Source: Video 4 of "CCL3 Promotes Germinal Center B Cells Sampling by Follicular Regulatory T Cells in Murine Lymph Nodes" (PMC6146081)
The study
The authors use two-photon microscopy of mouse lymph nodes to ask whether CCL3 made by germinal centre (GC) B cells affects their encounters with follicular T cells, both regulatory (Tfr) and helper (Tfh).

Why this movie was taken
It covers the Tfh cells. An explanted inguinal lymph node was imaged 8 days after immunization. Red: Tfh cells (apparently transferred OVA-specific OTII T cells expressing tdTomato). Cyan: CCL3+/+ HyHEL10 B cells expressing CFP. Green: CCL3-/- HyHEL10 B cells expressing GFP. Both B cell types recognise the same antigen (DEL) and share the same GC. The overview is a 140 µm z-stack in a 3D box; close-ups of selected cells are 10 µm z-projections with on-screen text and dashed circles. Stacks were taken every 20-25 s; imaged planes were 435 × 435 µm. The clock is hh:mm:ss and may restart in close-ups. No scale bar is seen in the two frames checked.

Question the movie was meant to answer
How do Tfh cells behave around GC B cells with and without CCL3, and what do individual encounters look like?

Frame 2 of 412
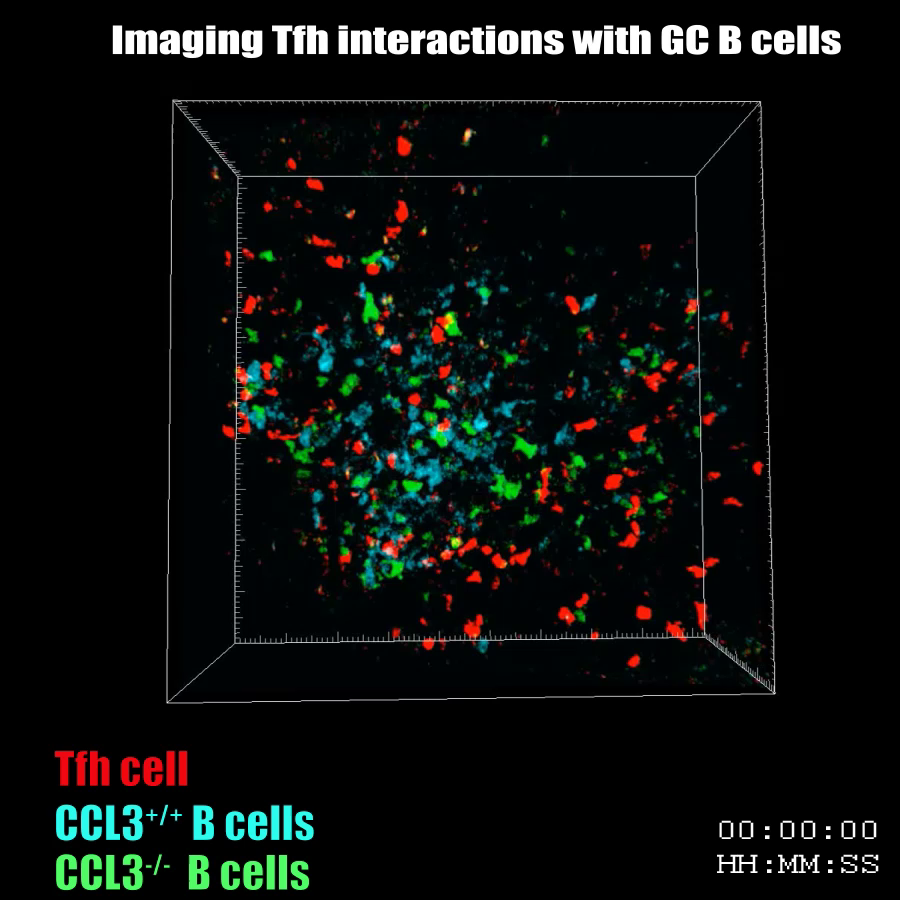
A germinal centre, eight days after immunization, is at work in this explanted lymph node. B cells here mutate their antigen receptors, capture antigen and present its peptides on MHC class II. Tfh cells crawl among them and, on recognising peptide, give CD40L and cytokines such as IL-21, which favour survival and further division. From other work, these contacts are mostly brief, so B cells compete for limited help. CCL3 can attract cells bearing CCR1 or CCR5. Because CCL3+/+ and CCL3-/- B cells share antigen specificity and one germinal centre, the experiment asks whether a B cell's own CCL3 changes how Tfh cells meet it; CCL3 diffusing from wild-type neighbours could blunt any difference.

At time zero, B cells of both genotypes intermingle in one dense cluster, so CCL3 loss has not visibly excluded the mutants from it. Tfh cells lie within the cluster, but many surround it, probably in the neighbouring follicle or near the T zone, so not all need be germinal centre residents. Several Tfh cells are elongated, as crawling T cells typically are, though movement cannot yet be judged. Some adjoin or overlap B cells of either genotype, but 140 µm of depth is collapsed here, so overlap does not prove contact.

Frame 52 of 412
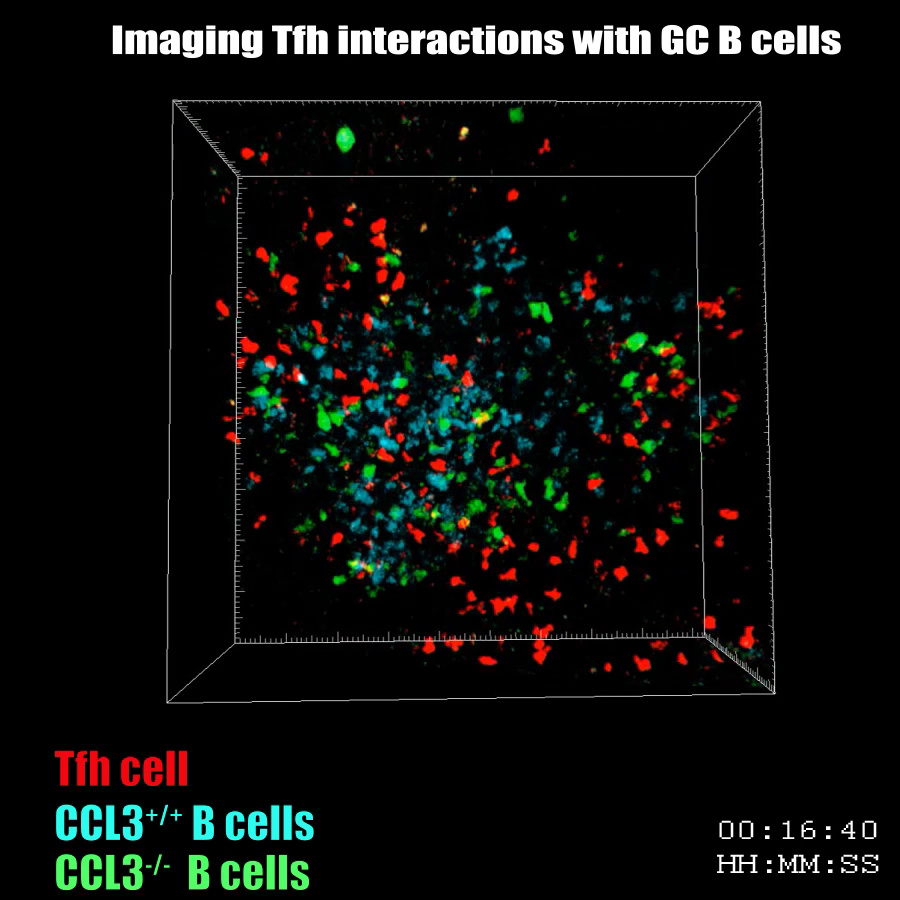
Tfh cells and B cells are actively migrating, yet the germinal centre holds together. Over almost 17 minutes, Tfh cells rearrange within and around the cluster, changing between compact and elongated shapes, while the dense CCL3+/+ B cell region keeps roughly its place. A few small two-channel spots, probably autofluorescent cells or debris, stay nearly fixed, so tissue drift cannot explain this reshuffling.

Individual cells move by actin-driven crawling, while chemokine cues, probably CXCL13 acting on CXCR5, help retain the population. CCL3-/- B cells also change position and remain mixed with wild-type cells, so losing CCL3 does not visibly stop them moving or expel them. One is the exception: clear from about 9 minutes and already well outside the cluster, it draws a further 30 µm or so away by 16:40 and ends rounded; its fate is unclear.

Tfh cells remain plentiful around the cluster, and about a quarter of them lie over its central region throughout, so there is no obvious net influx or gathering around either genotype. Changing Tfh–B cell overlaps fit brief encounters, but the deep projection cannot establish contact or its duration.

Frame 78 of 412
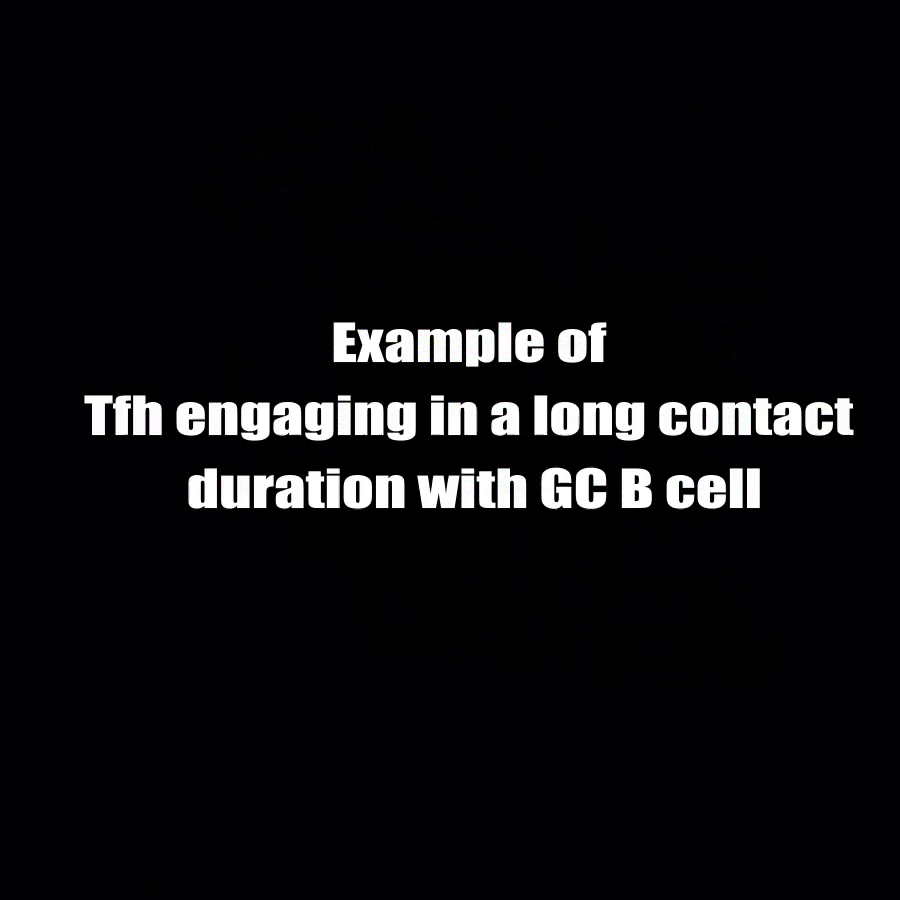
Tfh cells and B cells keep exchanging neighbours to the last overview stack at 24:40, while the germinal centre stays in place. The CCL3-/- B cell far outside it is clearly alive and motile: having drawn away until about 17 minutes, it turns round and over the last six minutes travels some 30-40 µm back toward the cluster, becoming tapered. That settles my earlier doubt about its rounding. A turn-about at 5-6 µm per minute looks more like wandering than steady guidance by CXCL13, though a late response to the cue remains possible.

Within the cluster, most Tfh–B cell overlaps shift within minutes, but one overlap with CCL3-/- signal persists near the centre from about 18:40 to the end, some six minutes. Its proportions change, and around 23:00 a distinct Tfh body lies beside the mutant before overlapping it again, so a single autofluorescent macrophage is unlikely. It could be a lasting pair, or different Tfh cells passing over one mutant in depth.

The authors now introduce a long contact, with no cells shown yet. In other work, peptide–MHC recognition and SAP-dependent adhesion stabilise such contacts, while ICOSL–CD40L feedback promotes broad, entangled ones and boosts help (PMC6099157). Here OVA-specific Tfh cells could recognise DEL-binding B cells only if the two antigens were linked, probably as DEL-OVA.

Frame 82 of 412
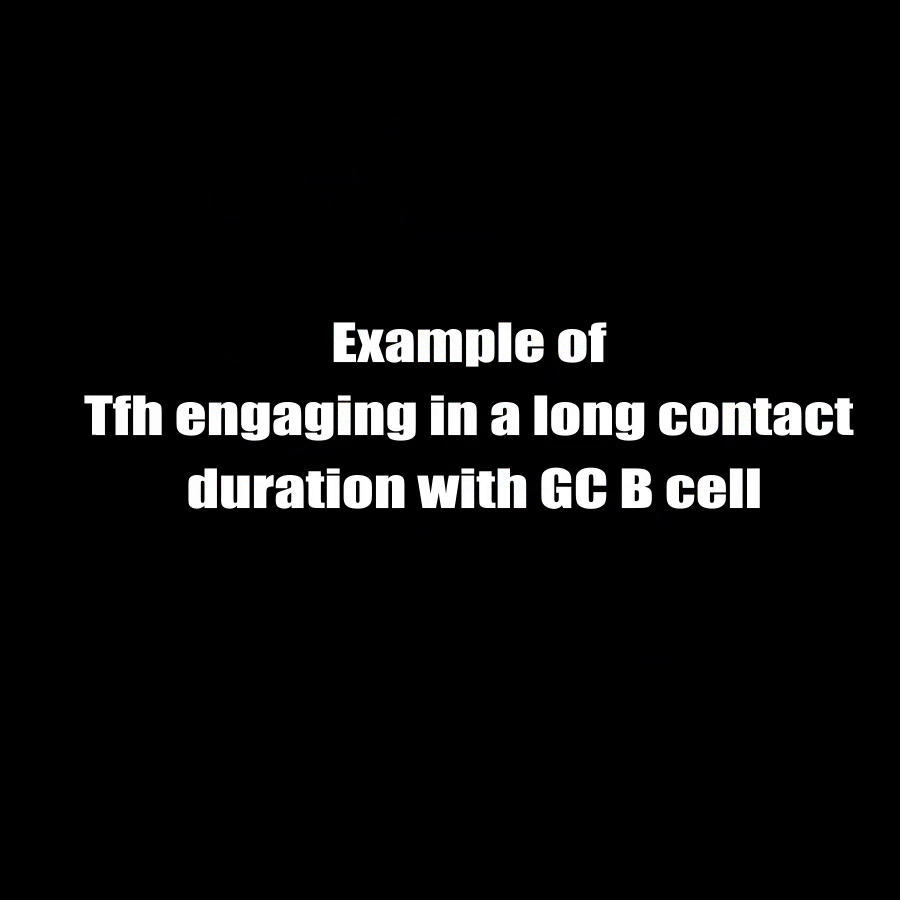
No cells are visible in this interval, which only continues the authors' introduction to a long Tfh–B cell contact, so it adds nothing about the germinal centre's behaviour. The introduction does not say whether the B cell partner makes CCL3, and one chosen pair can show what a long contact looks like but not how common it is for either genotype.

In other work, antigen makes germinal centre T cells slow down, broaden and lengthen their contacts and raise calcium (PMC6099157). At the T zone–follicle border, pairs instead keep moving together for tens of minutes to hours, led by the B cell, whereas contacts inside the follicle are shorter but broad and often entangled (PMC8528402). A real contact here should therefore keep a shared boundary through several stacks, whether the Tfh cell halts or travels with its partner. The coming 10 µm projection, only about one lymphocyte deep, should make chance stacking less likely than in the overview, though it cannot rule it out.

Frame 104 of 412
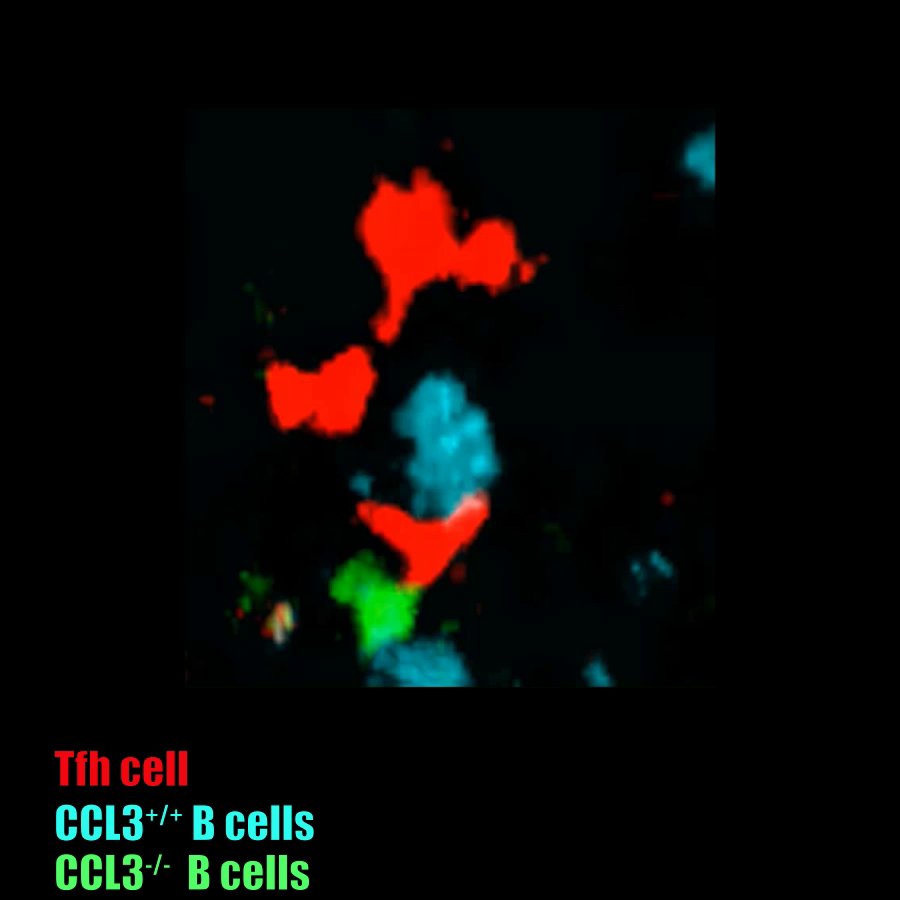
A Tfh cell appears to be engaging a CCL3+/+ B cell across a broad surface: it spreads into a cup against one end of the B cell, with the two signals overlapping along part of the boundary. In other work, T cell receptor signalling and LFA-1–ICAM-1 adhesion drive actin-based spreading like this, forming a synapse through which CD40L and cytokines can act locally. Whether this Tfh cell is receiving antigen signals is unknown; it could also be bending around an obstacle as it crawls.

Its narrow opposite end abuts a CCL3-/- B cell, so one Tfh cell may touch both genotypes at once, though the broader interface is with the wild-type cell. Other Tfh cells lie close by, one extending a process towards the same B cell without clearly reaching it, so proximity alone does not ensure engagement. The thin projection makes contact more plausible, but one moment cannot show its duration or whether CCL3 helped start it.

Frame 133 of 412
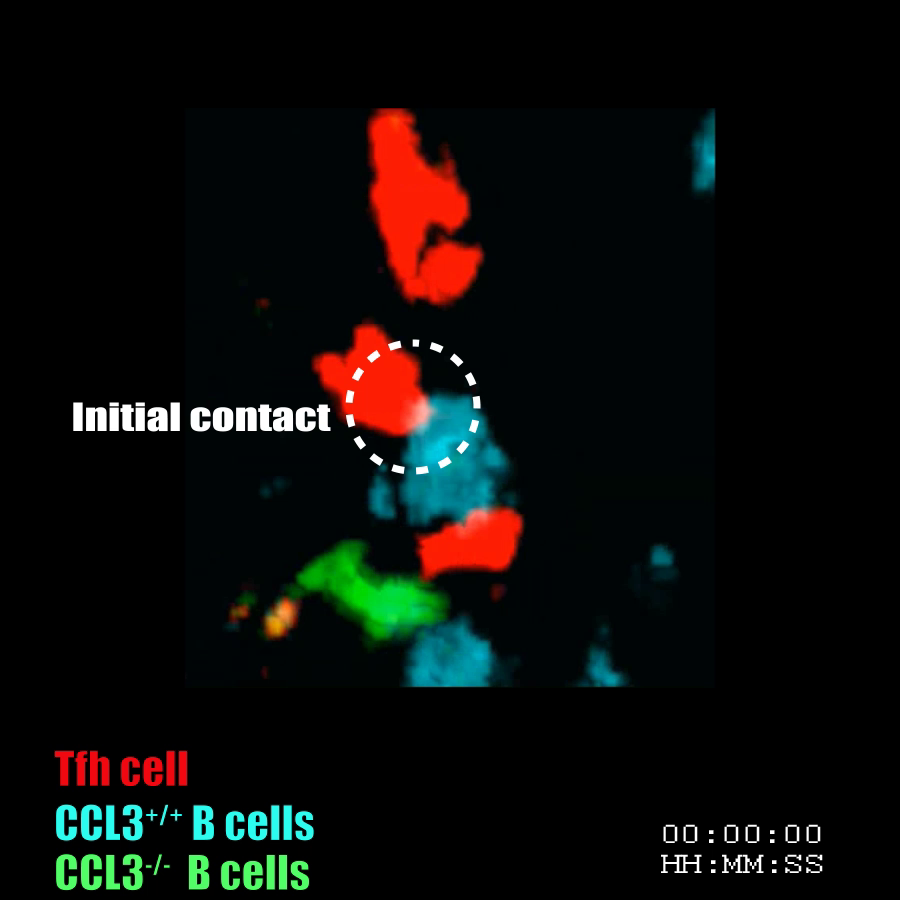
A Tfh cell has just reached the CCL3+/+ B cell and begins the contact the authors chose to follow. It started a short gap away beside the B cell, then closed that gap mostly by its own crawling, because the B cell shifted only slightly. A small overlap now joins its broad front to the B cell, while two lobes trail behind. The move would fit attraction by CCL3, but ordinary random crawling over so short a distance would look the same.

The Tfh cell I described as cupping the B cell's other end is therefore not the featured partner, though it still adjoins the B cell and has flattened into a block. It has lost its narrow link to the CCL3-/- B cell, which has elongated, so that touch was fleeting. One B cell now appears to hold two Tfh cells at once. The clock still reads zero, so the approach cannot be timed, and recognition of peptide remains unproven.

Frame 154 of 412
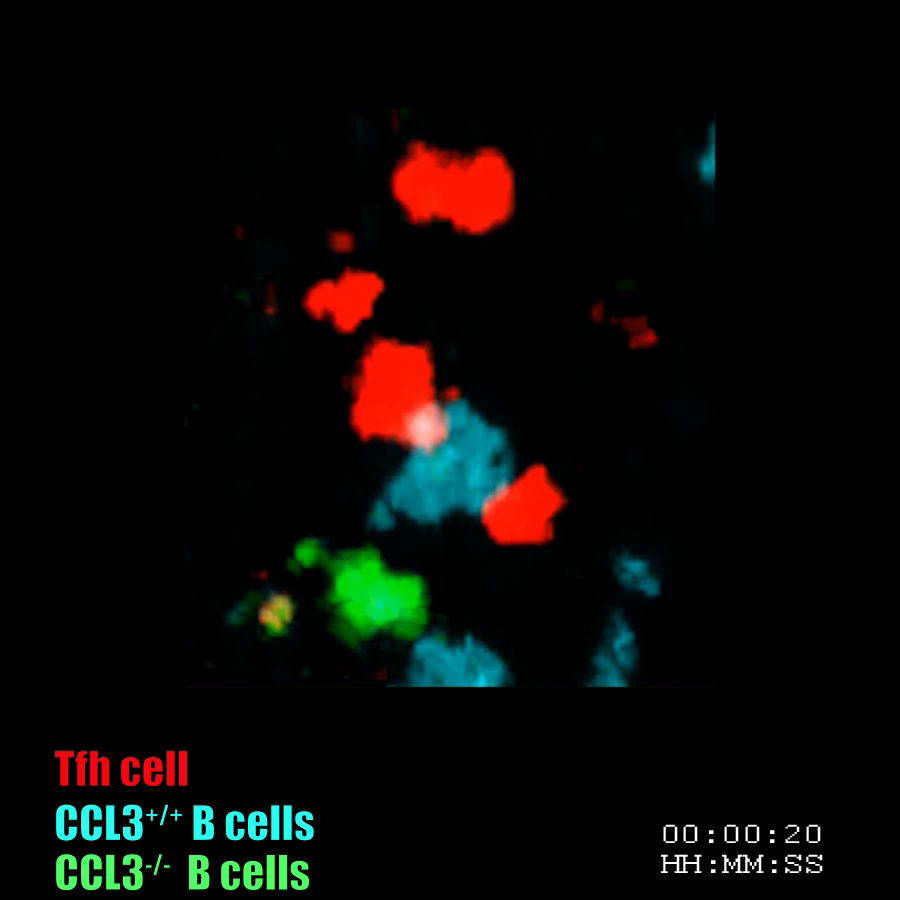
The Tfh cell keeps its grip on the CCL3+/+ B cell through the next stack, 20 seconds on, as its crawling shape gives way to a blockier one. Its two trailing lobes are no longer seen, so its rear has pulled in, while its front presses a little further into the B cell and the overlap there more than doubles at the same spot. That fits adhesion strengthening at a young synapse, perhaps leading to a T cell receptor stop signal, but the cell is still advancing and one interval cannot show arrest. The B cell also reshapes, tapering near the contact and spreading its opposite side, so both partners remain active.

The second Tfh cell has slid around the B cell's flank and now touches it only at a corner. "Hold" was therefore too strong in my last note: this looks more like scanning, even on a B cell that makes CCL3. The CCL3-/- B cell has become more compact, without a Tfh partner in this slice. A small Tfh fragment behind the featured cell could be a shed tail or another cell entering the slice.

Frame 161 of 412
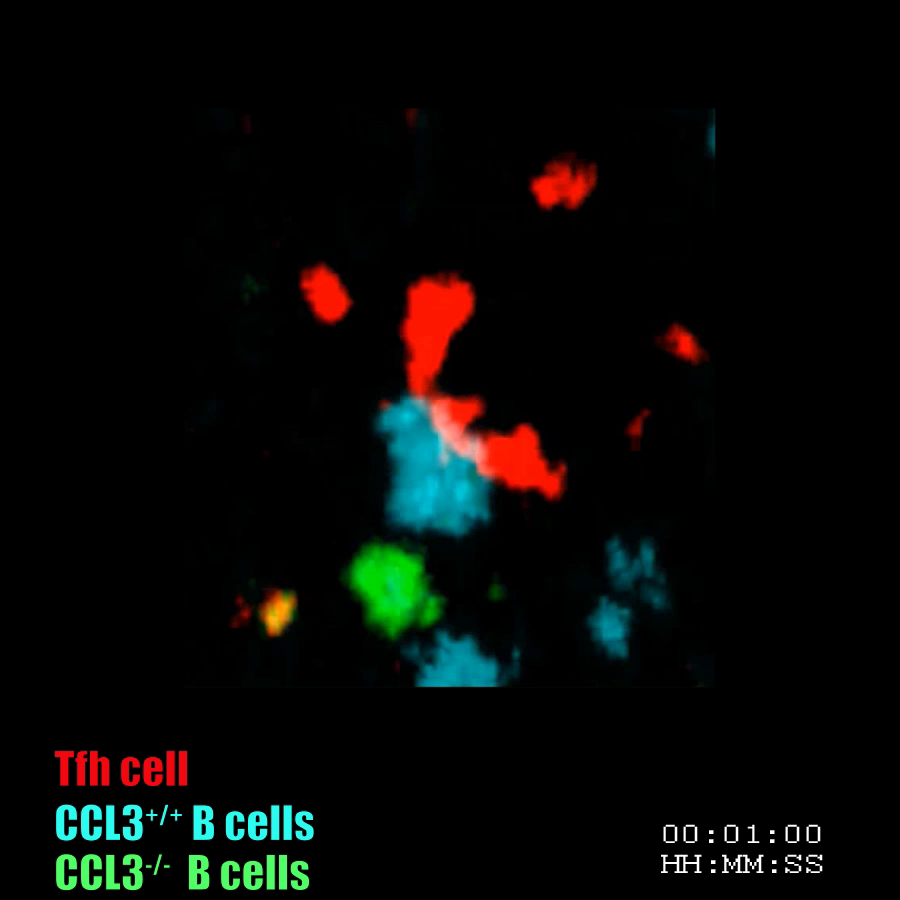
The Tfh cell briefly spreads its contact with the CCL3+/+ B cell, then largely pulls back without clearly letting go. By 40 seconds its front caps much of the B cell's near end, with a far broader overlap than before. By one minute its body has drawn away and thinned to a neck at that end, as the B cell lengthens towards it. Actin-driven spreading followed by myosin-driven contraction, with adhesion holding the tip, would look like this. The stable arrest I suggested has not appeared; this is a dynamic interface, and whether signalling sustains it is unknown.

The second Tfh cell regains contact along the flank, so my "scanning" reading may have underrated it. At one minute a continuous overlap runs from this cell to the first one's neck, and I cannot tell which membrane forms it. Both may be competing for one B cell, or sharing it. The nearby CCL3-/- B cell remains without a Tfh partner in this slice, but one neighbour says little about genotype.

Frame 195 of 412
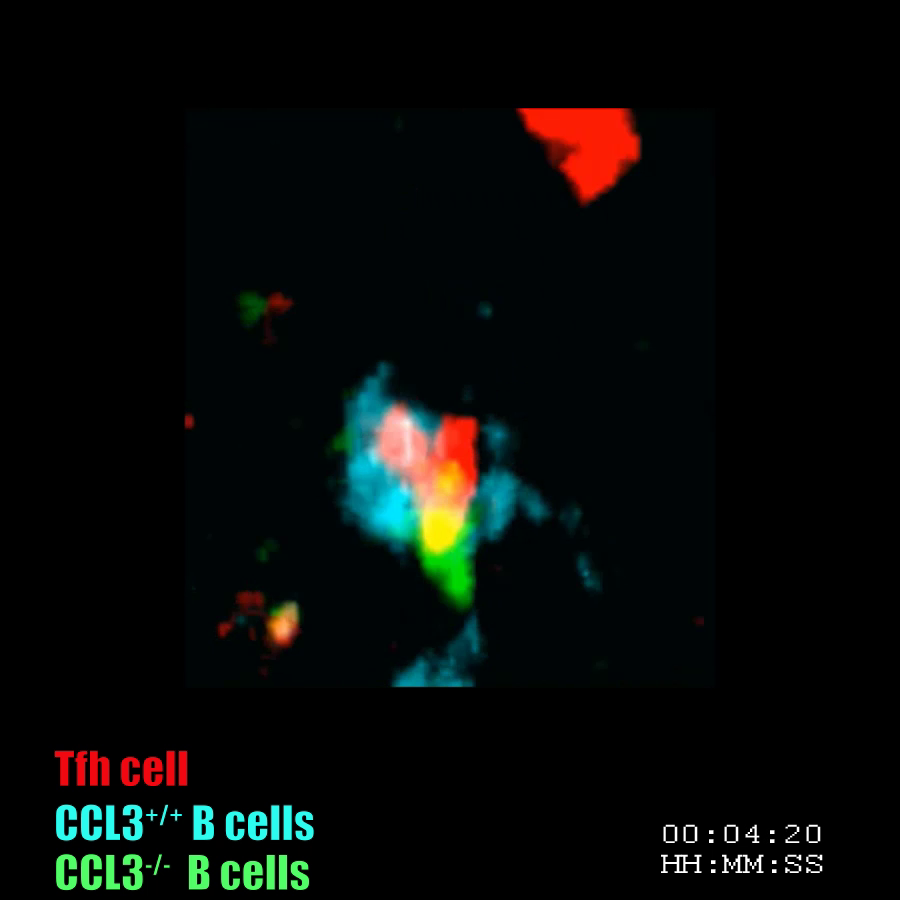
The featured Tfh cell settles into a broad, sustained contact with the CCL3+/+ B cell. After thinning to a tenuous link by 1:20, it appears to pour along the B cell's flank, then rounds into a compact body with a wide, flat interface from 2:40 to 3:40. This revives the stop-signal reading I had set aside: strengthening integrin adhesion and T cell receptor signalling could hold it there, though neither is measured. The second Tfh cell apparently leaves, so lasting sharing looks less likely, but identities blur around 1:20. A Tfh cell, perhaps that one, touches another CCL3+/+ B cell at 2:00 and moves off within about a minute, so making CCL3 does not guarantee a long contact.

Meanwhile the CCL3-/- B cell reaches the pair and overlaps the Tfh cell's lower end from about 3:00. By 4:20 the Tfh cell has forked and overlaps both genotypes. It may be engaging both, although stacking could inflate these overlaps.

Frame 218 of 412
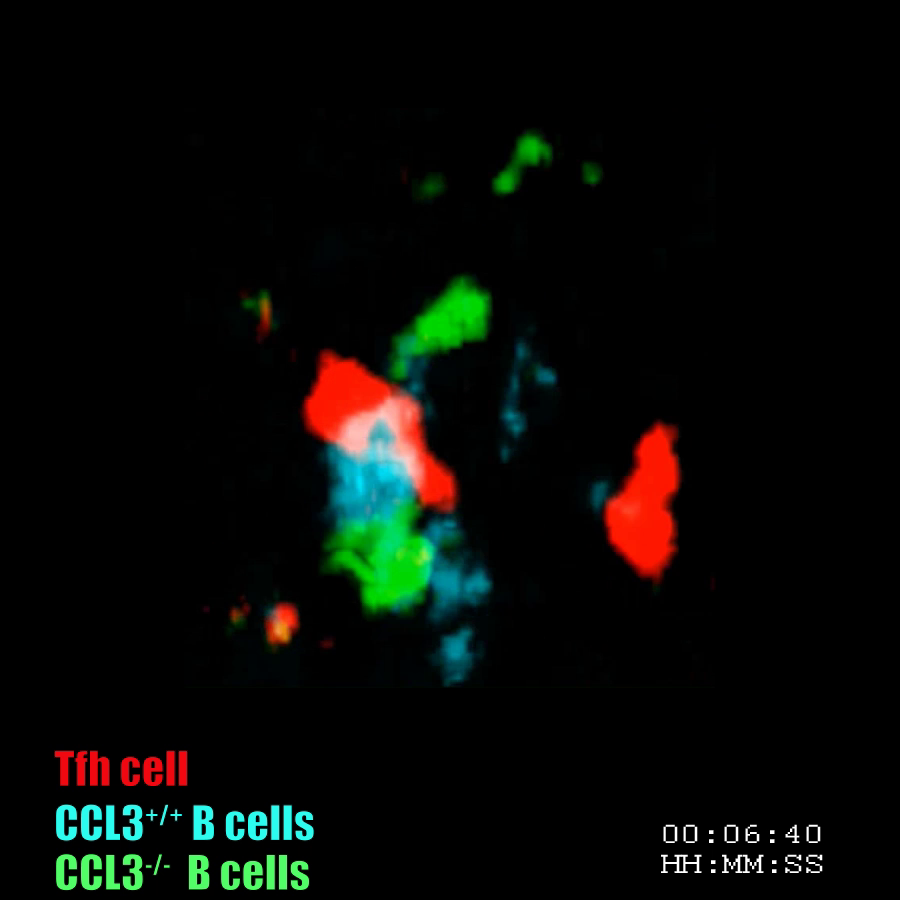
The Tfh cell stays with the CCL3+/+ B cell and loses the CCL3-/- one. Its overlap with the mutant shrinks from 4:40 and is gone by 5:20, after about two minutes, as the mutant shifts away while the wild-type pair stays together. That fits a brief contact beside a longer one, but a passing cell stacked in the slice would look the same, and differences in displayed peptide could matter as much as CCL3.

From 5:40 the Tfh cell stretches and spreads lobes away from its partner, then by 6:40 caps the B cell's end and sends an arm along its flank. This weakens my stop-signal reading: adhesion seems to tether a cell still actively remodelling its actin, closer to a mobile junction than an arrested synapse. Near-complete overlap around 5:20 probably includes one cell lying over the other.

Another Tfh cell passes nearby without joining, and a second CCL3-/- B cell comes close without clear overlap.

